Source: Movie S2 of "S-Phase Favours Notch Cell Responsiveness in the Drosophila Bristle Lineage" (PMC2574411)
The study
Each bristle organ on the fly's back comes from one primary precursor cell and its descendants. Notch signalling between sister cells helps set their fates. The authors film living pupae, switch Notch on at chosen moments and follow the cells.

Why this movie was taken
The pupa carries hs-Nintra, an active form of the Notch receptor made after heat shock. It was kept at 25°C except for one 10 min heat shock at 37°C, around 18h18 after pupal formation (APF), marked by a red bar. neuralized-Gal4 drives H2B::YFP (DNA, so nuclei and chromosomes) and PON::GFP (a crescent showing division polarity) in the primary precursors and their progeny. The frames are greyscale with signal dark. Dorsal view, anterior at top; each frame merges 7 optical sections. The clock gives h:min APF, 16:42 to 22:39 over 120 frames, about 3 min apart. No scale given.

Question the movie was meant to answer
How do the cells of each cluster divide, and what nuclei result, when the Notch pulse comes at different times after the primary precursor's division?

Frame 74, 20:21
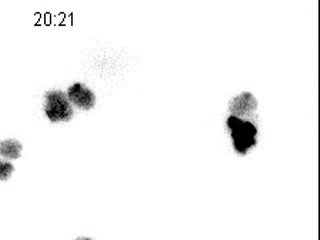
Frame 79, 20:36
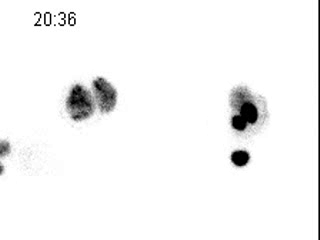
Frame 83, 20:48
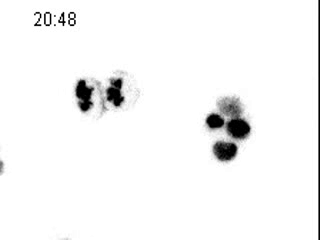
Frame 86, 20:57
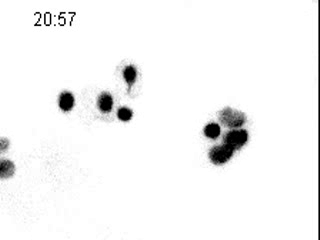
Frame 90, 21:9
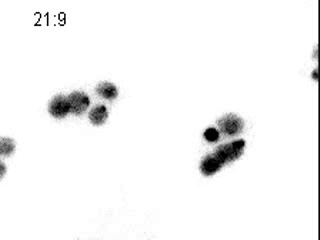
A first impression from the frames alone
Sisters divide together at an intermediate age, with probable pIIa condensing slightly first. Seen: probable pIIa has clumped chromatin by 20:42 and probable pIIb about 3 min later. Both chromosome sets have parted by 20:54, about 3 h 6 min after their pI anaphase. In the older cluster the ages were 2 h 42 min (pIIb) and 3 h 36 min (pIIa). Inference: simple conversion of pIIb to pIIa timing predicts that both divide at pIIa age. Dividing midway, with the order slightly reversed, suggests either that pIIa was also advanced or that the two sisters now share a common trigger. Cluster-to-cluster variation could also explain the absolute age, but less easily the tight synchrony.

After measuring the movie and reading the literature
Notch-pulsed sister cells divide together, as reported
In the one early-pulsed fly bristle cluster filmed, the two sister cells divided within the same 3-minute frame interval, as the source paper already reports, and their seemingly intermediate age fits the general heat-shock delay that the paper describes, without needing an advanced cell or a shared trigger.

In a normal bristle cluster the anterior daughter (pIIb) divides before its posterior sister (pIIa). The first reader saw the sisters of the early-pulsed cluster divide together, at an age between the two division ages of the late-pulsed cluster, and suspected an advanced pIIa or a shared trigger. The controls that would decide this are not in the films, and there is one cluster of each kind.

The event is real in 1 of 1 early-pulsed cluster. The primary precursor parts its chromosomes between frames 22 and 23, and the PON crescent marks the right-hand nucleus as anterior. Both daughters' chromosomes have parted at frame 85, so the two anaphases share one 3 min interval, 3h06 later. A posterior lead of one to two frames in condensation is visible by eye and in bright-pixel fraction, but CV measures do not support it clearly or at all and it is gone by anaphase. The late-pulsed cluster's 2h42 and 3h36 are correct.

The interpretation fails because that cluster is not a normal yardstick. The paper's lineage diagram puts the end of mitosis at about 2h17 for pIIb and 2h43 for pIIa (my reading). The late-pulsed cluster is thus late by about 25 and 53 min, and 3h06 is late, not early, for a pIIa. The paper says short heat shocks delay development by up to two hours. Fig S4 agrees: clusters shocked at 105 min and fixed at least 90 min later still had two cells. Why delay should differ between clusters is untested, and the modest pIIb delay does not fit a uniform effect on G2.

The paper also reports the synchrony: the anterior cell divided 'once and almost simultaneously with the posterior cell'. Its figure shows this cluster at 20h54 and stains it as two sockets and two shafts. Two sisters of one fate need no shared trigger to divide near the same time. Counting against shared fate as a full account, two pIIb sisters in Movie S1 were about 18 min apart, so one-frame synchrony here may include luck.

One lead remains: in 3 of 3 equalised clusters (this one, Movie S1, Fig S3) the posterior sister was first, but one is soft, it was noticed afterwards, and chance gives 1 in 8.

Nearest known result: the source paper itself. What is left as new is an interval and a doubtful order in one cluster. Verdict: observation confirmed, interpretation not supported, main result already in the source paper.

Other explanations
(1) pIIa was advanced by extra Notch. For: 30 min younger at division than the late-pulsed cluster's pIIa (1 versus 1). Against: later than the paper's normal pIIa by about 23 min, and the reference cell was itself about 53 min late. An advance masked by heat-shock delay is not excluded without controls. About 5%. 
(2) Sisters share a common trigger. For: same-frame anaphase in 1 of 1, tighter than 18 min in Movie S1's same-fate pair. Against: shared fate plus chance is enough; the Movie S1 pair and the 54 min gap in the late-pulsed cluster show sisters are not generally coupled. About 5%. 
(3) Heat shock alone synchronises sisters. Against: the late-pulsed cluster in the same animal kept a 54 min gap. For: it was in G2 when shocked, so it is not a matched control. About 5%. 
(4) Cell-to-cell variation contributes to the ages; it cannot be measured with one cluster. 
(5) Identity swap at the heat shock: disfavoured by kept order and size; would alter only the order claim. 
(6) Imaging artefact affects condensation measures, not the separated chromosome sets.

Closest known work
PMC2574411 (source, opened): the same cluster and the same near-simultaneous division; left as new are only the interval of 3h06 and a soft 3-6 min order in condensation. PMC2715135 (opened, passages): pIIb normally divides before pIIa; no Nintra synchrony at this stage in the passages read. PMC4958321 (opened, passages): Notch signalling sets division time of notum epithelial cells downstream of Cdc25; different cells, but a precedent for Notch changing division time. PMC8516416 and PMC7823167: openings only, not opened. Searches gave no closer case by title and opening.

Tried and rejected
Connected-component statistics merged the touching nuclei. Core CV after a K-means split did not show the posterior lead. The same analysis on Movie S1 failed by picking up the coloured bar, so it was read by eye. Clusters at the left, right and bottom edges leave the field and cannot serve as timing references. No repeated frames below threshold. Searches for a Drosophila heat-shock mitotic-delay paper found nothing relevant.

